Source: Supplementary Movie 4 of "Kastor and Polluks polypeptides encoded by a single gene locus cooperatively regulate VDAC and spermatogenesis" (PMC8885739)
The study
The authors study two small polypeptides, Kastor and Polluks, predicted from one mouse locus (Gm9999) that had been annotated as a long noncoding RNA expressed in testis. They make CRISPR–Cas9 knockout mice lacking Kastor, Polluks, both, or the mitochondrial channel VDAC3, and examine their sperm.

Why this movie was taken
It is one of five matching movies, one per genotype (wild type, Kastor knockout, Polluks knockout, double knockout, VDAC3 knockout). This one shows live mature spermatozoa from the cauda epididymis of adult mice lacking both Kastor and Polluks. Single panel, greyscale, sperm bright on a dark background; no fluorescent marker is mentioned for this recording. It was filmed on an upright microscope with a high-speed camera at 200 frames per second; whether every recorded frame is in the file and the playback speed are not stated, and some frames are repeats. No clock or scale bar is visible in the frames supplied. The authors used such recordings to measure the bending angle of the midpiece, the part of the sperm that carries the mitochondria.

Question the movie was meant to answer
How do spermatozoa lacking both polypeptides move, and how does the midpiece behave during that movement?

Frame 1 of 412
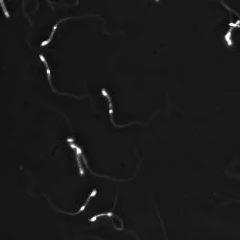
A mouse sperm is a motor with its fuel supply built in. Behind the head, mitochondria wrap helically around the outer dense fibres and axoneme to form the midpiece; beyond the annulus, a fibrous sheath surrounds the long principal piece. Axonemal dynein burns ATP to slide the microtubule doublets, and in normal sperm this sliding becomes bends that travel tailward, with the midpiece flexing as part of the beat. These cells lack Kastor and Polluks. The parallel VDAC3 knockout suggests that the authors are testing a link to this channel of the outer mitochondrial membrane, so a defect could act through energy supply, sheath architecture or midpiece stiffness.

The cells are assembled with the normal order of parts: a bright head, a midpiece, and a faint, long principal piece. A compact bright spot sits near the end of most midpieces, probably a retained cytoplasmic droplet at the annulus, which is common in cauda sperm. Several midpieces look straight or gently curved, while stronger curvature begins just beyond that spot; one tail even loops there. Some midpieces scatter light unevenly, but this cannot establish gaps in the sheath. One group contains overlapping cells or a folded flagellum. A single frame cannot separate a passing beat phase from a fixed shape, so motility remains open.

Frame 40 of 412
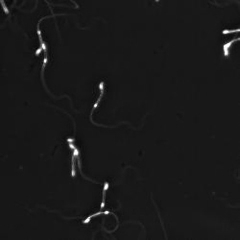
The axonemes are working: dynein sliding still produces bends in the principal piece without Kastor and Polluks, so these sperm are motile and have enough ATP to beat. Along the central cell the distal waves keep reshaping, while its strong bend just past the presumed annulus stays on the same side and tightens. Its midpiece swings through a large angle but bends only mildly. The lower free cell's midpiece likewise pivots almost as a rod, and the looped cell keeps its gentle midpiece arc while the loop beyond it opens. Bending thus seems concentrated past the mitochondrial sheath, probably because the midpiece is stiff, although weak sliding there could look similar.

Free cells advance modestly, and two upper sperm drive their heads past each other. In the clump the heads stay anchored while a free midpiece swings. Midpiece mottling comes and goes, so it probably reflects orientation rather than fixed sheath gaps.

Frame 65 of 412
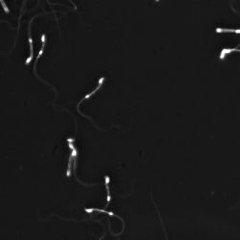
The flagella keep producing thrust from the principal piece, while the mitochondria-wrapped midpiece is turned mostly as a lever. In the central sperm, the distal waves repeatedly reshape while the midpiece swings progressively sideways by about 25°. The bend beyond its presumed annulus stays on the same side, so this bias has lasted through several changes of distal wave shape. The lower free sperm turns steadily the other way, by about 15°, with little midpiece curvature. A bend held on one side should steer a cell round a circle in this way. The looped cell turns its midpiece by about 30° with its gentle arc largely preserved and its loop more open. All this fits a stiff sheath, though weak local sliding remains possible.

The two upper sperm separate cleanly, so their overlap was a crossing. In the one facing the opposite way, the sharper angle lies at the neck while the midpiece stays almost straight. Free cells gain only a fraction of a midpiece length. Whether this differs from wild type needs the matching movie.

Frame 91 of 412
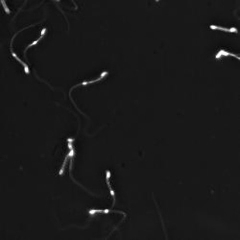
The principal piece builds a strong bend just past the presumed annulus, and this torque swings the midpiece with little curvature of its own. The upper sperm facing the same way as the central cell shows the order: its proximal tail straightens, then quickly bends again toward the same side while the midpiece swings sharply sideways. In the central sperm, distal waves keep changing while the same-sided bend tightens more slowly. Dynein activity may therefore be biased toward one side, though bends still form and relax.

The oppositely facing sperm's neck opens as its tail curves into a C, so the sharp neck angle was transient rather than a fixed defect. In the formerly looped cell, the tail is now a hook and the gentle midpiece arc looks straight, but also abruptly shorter. It has probably rolled or tilted, so apparent straightness alone does not prove stiffness; repeated rod-like swings in several cells are better evidence.

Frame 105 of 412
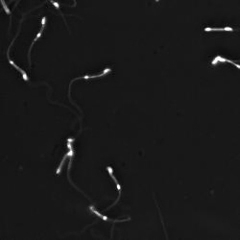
The flagella are now releasing some proximal bends while building others, so dynein switching still works in these double-knockout cells. In the two upper sperm, the proximal tail curves open and each cell glides forward by roughly half a midpiece length. Their midpieces swing less than before, but the oppositely facing cell gains ground no faster than when it was swinging widely, so turning does not obviously cost it progress. The lower free sperm does the reverse: its proximal tail tightens into a C just past the presumed annulus, mostly late in the interval, and swings the nearly straight midpiece. The central cell keeps its same-sided bend and gentle midpiece arc while distal waves change, so its bias persists even though others relax.

The formerly looped cell's midpiece regains apparent length as its head dims and narrows and its tail hook is seen edge-on, so the cell is rolling about its long axis. At the field edge, one sperm advances with a straight midpiece; its neighbour keeps a sharp angle near the head while moving, either a fixed bend or two attached cells.

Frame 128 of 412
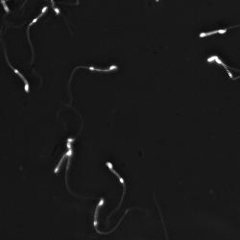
The axonemes are beating around a one-sided set-point: dynein switching still relaxes and rebuilds the proximal bend, but rarely reverses it. The central cell's bend past the presumed annulus partly opens and retightens twice without changing side, so the bias is not a locked bend. The upper sperm facing the same way straightens its tail, then bends it sharply to the same side late in the interval, swinging its nearly straight midpiece after gliding forward.

My "rod" description was too strong: the oppositely facing upper sperm curves its neck and anterior midpiece opposite to its opening tail bend, then bows the other way, so its midpiece can flex. The formerly looped cell is different. Its tail hook passes through an edge-on view and reappears as a U on the opposite side, and its midpiece arc returns as a mirror image of similar depth. It has rolled over, so its swing of about 70° and its new bow are largely a change of view and need no dynein reversal.

Two filaments now trail the angled cell at the field edge, favouring two attached sperm over one fixed bend.

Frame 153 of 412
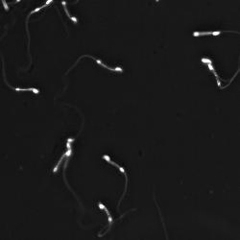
The formerly looped sperm rolls over again, which swaps the apparent side of its bends. Its tail U narrows to an edge-on line with a bright tip while the midpiece shortens in projection, then opens as a hook curling the other way. The midpiece looks straight when edge-on and then bows in the opposite direction, reaching a depth similar to before. A curved flagellum turning about its long axis explains this better than alternating dynein activity, so it is poor evidence that the mitochondrial sheath has bent both ways. Episodic rolling of this kind is known in normal mouse sperm, where it lets an asymmetrical beat give a straighter path [PMC4354980].

Elsewhere the one-sided bias persists. The upper sperm that began facing the other way, now pointing the same way as the central cell, deepens its proximal bend, swinging a nearly straight midpiece through about 50°, mostly mid-interval, and leaving it angled at the neck. The central cell opens its proximal bend without reversing it, while its midpiece bows gently the opposite way. The other upper sperm keeps advancing and is leaving the field.

The angled cell's two filaments separate and converge as it moves, further supporting two attached sperm.

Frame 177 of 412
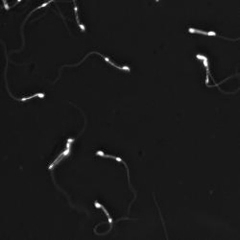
The axonemes keep beating about their one-sided set-point, and one sperm shows nearly a whole cycle. In the upper sperm facing the same way as the central cell, the proximal tail bend relaxes until tail and midpiece almost align. It then re-forms on the same side in about half that time, swinging the midpiece by roughly 35-40° with only slight curvature. Dynein switching thus works, but its two phases are unequal.

The central cell glides forward nearly half a midpiece length while waves reshape its distal tail. Its gentle midpiece arc barely changes, so propulsion can continue with little midpiece flexion. In the formerly looped sperm, the tight hook opens into a round loop, yet the midpiece keeps its new bow.

The angled cell's two tails now diverge and cross, strengthening the case for two attached sperm. In the clump, a flagellum closes alongside the protruding midpiece; this could be a neighbour's tail or a folded flagellum, so it is poor evidence for midpiece bending.

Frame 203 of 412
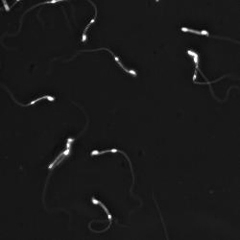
The flagella turn the midpiece and drive the cell forward at the same time, in proportions that differ between cells. In the sperm entering head-first beside the crossing tail, the midpiece holds its direction, then swings about 45° in the second half of the interval as a strong bend appears just past the presumed annulus; its slight bow stays on the same side, and the cell still gains about four-fifths of a midpiece length. The sperm between that cell and the clump opens its deep tail C and glides only about half a midpiece length with almost no net turning, its midpiece bowed gently against the tail bend. A large turn therefore need not cost progress.

The clump gives a useful comparison. The protruding midpiece stays held while its tail sweeps from side to side more than once, so dynein can alternate bending repeatedly here without much midpiece motion, probably because the head is anchored. The formerly looped sperm widens its loop without reversing it, and its midpiece keeps the same bow.

In the attached pair, one tail stays sharply angled just past its bright spot as the pair advances, possibly a fixed bend at the annulus.

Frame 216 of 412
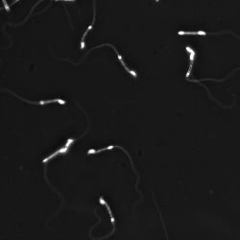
The flagella alternate their bending, yet the midpieces respond mainly by rocking within a narrow arc. In the sperm gliding just above the clump, the proximal bend flattens as the midpiece swings steadily by about 20°, then the midpiece swings partway back late and quickly; its bow fades, and the cell gains about half a midpiece length. The sperm beside the clump rocks only 10-15° and returns while its proximal bend loosens and tightens on the same side. Dynein switching therefore rocks the midpiece, but little curvature reverses within it.

The formerly looped sperm uncoils its far tail into an opposite curve as its midpiece turns and straightens somewhat, so its bow can relax.

In the clump, the protruding midpiece pivots about 15° and a parallel strand closes onto it while its tail forms an S, so "held" was too strong. The clump's other tail keeps its arc, probably because that cell is immotile or pinned.

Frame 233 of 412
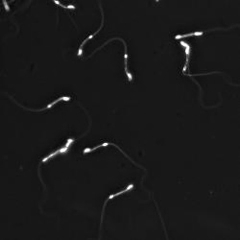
The flagellum of the formerly looped sperm unloads its stored bend like a spring, turning the midpiece by about 90°, with most of the turn in the first third of the interval. Its midpiece loses its bow and becomes nearly straight as the tail U opens, and a new bend then appears past the presumed annulus on the opposite side. This could be a true dynein reversal, but the head blurs and dims mid-turn, so the cell probably also rolled or tilted, as it did before. I therefore cannot count it as escape from the one-sided bias.

In the sperm above the clump, the midpiece rocks through about 30°, swings most of the way back and starts out again. It bows modestly against the tail curve, most clearly on the return, so some flexion accompanies the rocking. The central sperm turns its midpiece by about 30° as its same-sided proximal bend deepens, and hardly advances; the sperm entering head-first turns by only about 12°. In the clump, the tail sweeps repeatedly while the anchored midpiece barely moves.

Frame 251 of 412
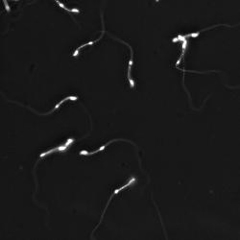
The flagella are moving bends tailward in two cells, so dynein activation still propagates along the axoneme without Kastor and Polluks. In the sperm beside the clump, the sharp bend just past the presumed annulus broadens into an arc farther along the tail. Its midpiece bows more deeply the opposite way yet keeps nearly the same direction, so the sheath can flex smoothly within the S-shaped wave.

In the formerly looped sperm, the newly reversed proximal bend straightens and curvature appears farther back. The cell glides about a third of a midpiece length with its midpiece almost rod-like, so the opposite-side bend was transient, although its blurred head still suggests tilting.

The sperm above the clump rocks its midpiece nearly 30° and back within about ten frames, much faster than the head-first cell, which turns about 20° early and then nearly stops as its proximal bend deepens.

The attached pair drives into the field-edge sperm; one tail keeps its sharp angle, favouring a fixed bend there.

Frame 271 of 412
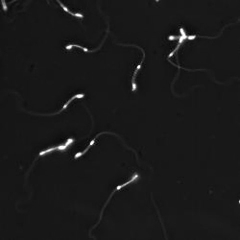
The flagella are again loading same-sided bends just past the presumed annulus, and the midpieces swing in response. In the sperm beside the clump, the proximal bend re-forms and the midpiece turns by nearly 30°, mostly in the first half of the interval, then holds that angle. Its deep opposite bow largely straightens, so midpiece curvature can relax as well as form. One of the two upper sperm with crossing tails turns its midpiece by about 50° and stalls, but keeps a bow against the deepening tail bend. Swinging and bowing are therefore separable, probably because passive resistance and local sliding combine differently through the beat.

The sperm above the clump kicks its midpiece more than 20° and largely back late in the interval; its midpiece straightens during the kick and bows again afterward. Even beading appears briefly in two midpieces with orientation, so it cannot be read as mitochondrial gaps.

The attached pair pivots against the field-edge sperm, yet one tail keeps its sharp angle while the other reshapes, further favouring a fixed bend.

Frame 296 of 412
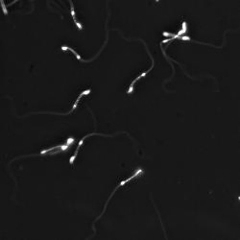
The axonemes again show an uneven two-phase beat, most clearly in the upper crossing-tail sperm farther from the attached pair. Its proximal tail bend relaxes over the first half as the midpiece drifts by about 20°, then re-forms on the same side, throwing the midpiece back by nearly 50°, about 40° of it within five frames. This repeats the slow release and fast reload seen earlier in another sperm, so the asymmetry probably reflects unequal dynein activity on opposite sides of the axoneme. Because each throw exceeds the drift before it, the cell ratchets round in one direction.

Its crossing-tail partner turns its midpiece more gradually, by about 30°, and keeps its bow against the tail bend. The sperm above the clump swings about 30° and then roughly halfway back; its bow flattens and partly returns. The midpieces thus flex modestly while mainly pivoting. The formerly looped sperm glides about a third of a midpiece length with its midpiece straight and direction unchanged, while distal waves reshape.

In the clump, a strand separates from the protruding midpiece, showing two filaments there.

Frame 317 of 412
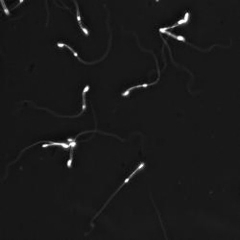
The sperm beside the clump swims across it: its head leads past the clumped heads and its presumed annulus ends up beneath them, with its tail still waving behind. As it passes, the clumped heads begin to part, and one small bright head stays where it has been, probably stuck to the glass.

The flagella elsewhere repeat the uneven beat, now in the sperm above the clump. Its proximal tail bend opens over the first half as the midpiece drifts by about 10° and loses its bow. The bend then re-forms on the same side, swinging the midpiece back by about 40°, with over half of that turn within a few frames. A third cell with slow release and fast reload makes unequal dynein activity more likely than one cell's quirk.

The crossing-tail sperm nearer the attached pair turns its midpiece by about 25°, bowed against the tightening tail bend, whereas its partner swings about 15° one way, 35° back and 20° out again. The formerly looped sperm pulls its proximal tail almost straight as it glides about a quarter of a midpiece length, so the one-sided bend can relax fully.

A filament in the clump extends past the protruding midpiece's bright spot, so the sweeping tail may belong to a neighbour.

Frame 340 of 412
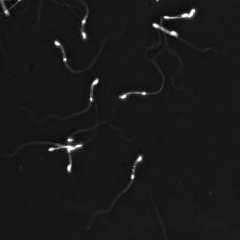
The flagella keep repeating the slow-release, fast-reload beat. In the sperm above the clump, the proximal tail bend opens as the midpiece drifts nearly 20° and straightens, then re-forms on the same side, throwing the midpiece back by nearly 20° within about five frames. The cell glides more than half a midpiece length meanwhile.

The formerly looped sperm sends waves back into its straightened tail. Its midpiece turns gradually by about 25° and changes from a straight rod to a shallow bow opposite the proximal tail bend, so its straightness was a beat phase or a change of view rather than an inability to flex. Even beading accompanies this turn but appears transiently in the sperm above the clump, favouring an orientation-dependent view of the sheath over gaps.

In the clump, the protruding midpiece shifts inward by about a third of its length as a bright end, probably a head, emerges opposite, while one small bright head stays put. The sperm that swam across now points away from the clump with its annulus hidden under its neighbours. Its passage or the clumped tails' own beating is sliding the cells past one another, so this anchoring is loose.

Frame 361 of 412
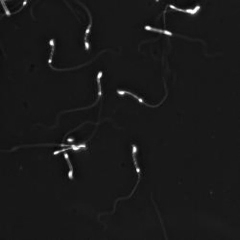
The axonemes reload their proximal bends in several free cells. In the sperm above the clump, the tail opens while the midpiece drifts about 18°, bowing gently; the same-sided bend then re-forms and throws the midpiece back by about 30° as it straightens. The crossing-tail sperm farther from the attached pair does likewise, swinging back by about 40°. The free sperm facing the one above the clump turns about 30°, mostly mid-to-late, but keeps its midpiece bowed against its deepening tail U. The formerly looped cell also turns nearly 30° late. These separated cells accelerate together, probably by chance: only every fifth frame is a repeat, which is too even to create the fast phase.

The sperm that swam across the clump now pulls clear of it head-first, by about a third of a midpiece length, and its annular spot comes into view. Its tail waves behind it across its neighbours, so contact with them has not stopped it swimming; it was passing rather than trapped.

One tail of the attached pair keeps its sharp angle as the pair moves, again favouring a fixed bend.

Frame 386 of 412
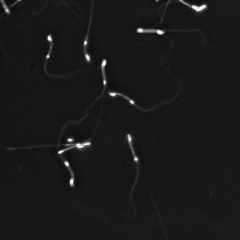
The flagella are gliding on a smaller, more even rocking beat, so the slow-release, fast-reload pattern is one mode rather than a constant property of these cells. The sperm facing the one above the clump swings its midpiece about 15° one way and 20° back in roughly equal times, returning to a similar angle after about 17 frames. Its proximal bend stays on the same side, with the midpiece bowed against it, so dynein activity alternates around a persistent set-point.

The sperm above the clump rocks its midpiece about 25° with a transient bow, yet gains about two-thirds of a midpiece length as its proximal tail opens. The formerly looped cell gains over half while rocking only about 10-15°. Similar gains thus come with different amounts of rocking.

The sperm that crossed the clump swims farther out, and its tail can be traced continuously past its neighbours. The overlying cells shift sideways together, trailing a nearly straight tail, so that tail probably contributes little thrust.

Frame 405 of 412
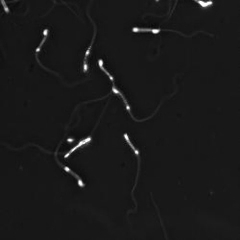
The flagella still load and release bends without Kastor and Polluks, now most clearly in the sperm that has swum across the clump. Its midpiece swings by roughly 45° over about 13 frames, then about 25° back within three to four frames, and is not held by the cells its tail still crosses. This slow-out, fast-back swing is the reverse of the earlier pattern, since here the bend loads slowly and releases quickly, so the unequal timing is not fixed.

The sperm above the clump turns its midpiece about 30° as its proximal tail bends, mostly late, and barely advances. The cell facing it turns about 30°, fastest mid-interval, then stops while its tail U deepens; its midpiece stays bowed against that U throughout. These two may stall because they meet, the head of one now lying against the other's proximal tail. One crossing-tail sperm gains over half a midpiece length with a turn under 20°.

The overlying clump cells rotate about 20° as the tail I thought contributed little thrust undulates, so that cell is active.

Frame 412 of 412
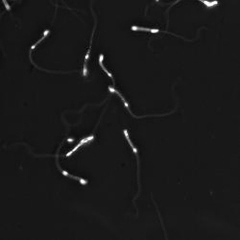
The axonemes are still beating as the movie ends, and several free cells hold proximal bends on the same side. The sperm that crossed the clump turns its midpiece by about 20°, mostly in the last few frames, as its tail C tightens. The upper sperm beside the downward-gliding cell turns by a similar amount, but steadily, while its C deepens. In the sperm with the tail U, the U opens into a sharper corner past the presumed annulus and a second bend farther out; its midpiece turns less than 10°. The cell just ahead of it bows its midpiece against the tail bend and sends vigorous waves down its distal tail, gliding forward by about a quarter of a midpiece length.

Overall, sperm lacking both polypeptides have working, propagating dynein activity, yet their midpieces mostly pivot and bow only modestly. In the matching wild-type movie the midpiece itself bends deeply and to alternate sides, so the weak bowing here is abnormal. Sheath stiffness or weak local sliding could explain it.

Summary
Each sperm is driven by axonemal dynein, which slides microtubule doublets to bend the tail, while mitochondria sheathe the midpiece. Without Kastor and Polluks, this motor still ran throughout all 412 frames; every fifth frame is a repeat, leaving 330 distinct ones (about 1.65 s if none was dropped). By frames 40–91, tails built strong bends just past the presumed annulus, swinging midpieces that curved little. The bend usually stayed on one side, so free cells circled: the central sperm's midpiece turned about 335° one way over the movie, its gentle bow almost unchanged. The formerly looped sperm rolled over near 105 and 145, which mirrored its bow and tail curl, and swung about 90° after 216, probably with rolling. Bends moved tailward in two cells around 251. Several cells relaxed a proximal bend slowly and rebuilt it quickly on the same side (177, 296–361); around 386 rocking was more even. The sperm beside the clump swam across it (306–361) and was beating clear of it by 405. At frame 412 the flagella were still bending, with several same-sided proximal bends.

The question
These double-knockout sperm are motile: they propagate tail waves and glide forward, often while swinging from side to side. Their midpieces mainly pivot as the proximal tail bends (40–91, 177, 296), but they are not rigid rods. They bow modestly, often against the tail bend, and the bow can deepen and relax (128, 251–271, 340). Bending is concentrated beyond the mitochondrial sheath. The matching wild-type movie shows what is missing: there the midpiece bends deeply to alternate sides, sweeping about 80° in a typical track, against about 25–30° here. By the same measure, sperm lacking only Kastor sweep about 70°, those lacking only Polluks about 50°, and those lacking VDAC3 about 15°. So midpiece flexion is reduced in this movie beyond either single loss, and VDAC3 loss looks similar. This rests on one movie and a few cells per genotype, in projection. The likeness to VDAC3 loss suggests a shared route but does not prove one, and a stiff sheath or weak local sliding could each cause it.

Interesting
First, the proximal bend usually reloads faster than it releases: in five free cells the midpiece turned 1.3–1.9 times faster, on average, in the direction of net turning than against it, though one cell briefly did the opposite (405). This could mean unequal dynein activity on opposite sides of the axoneme, perhaps tuned by calcium. I am moderately sure of the asymmetry, and the evenly spaced repeats cannot create it. Tracing tail curvature in original recordings of all genotypes, with calcium buffered, would test it.

Second, one-sided beating makes non-rolling cells circle, while one cell rolls. In normal mouse sperm, rolling turns an asymmetrical beat into a roughly straight path, and non-rolling cells circle [PMC4354980]. Whether a stiff midpiece makes rolling rarer is a guess; counting rolls per beat in each genotype would test it. How much a cell turned did not reliably predict how far it advanced.

Third, most midpieces end in a bright spot, probably a cytoplasmic droplet and also present in wild type, and one tail of the attached pair stays sharply angled there (203–361). In mice whose germ cells lack a volume-regulated anion channel, failed volume control goes with retained cytoplasm and angled tails [PMC6066314]. That link is a guess from one cell; counting droplets and angled tails across osmolalities, with electron microscopy of the annulus, would test it.

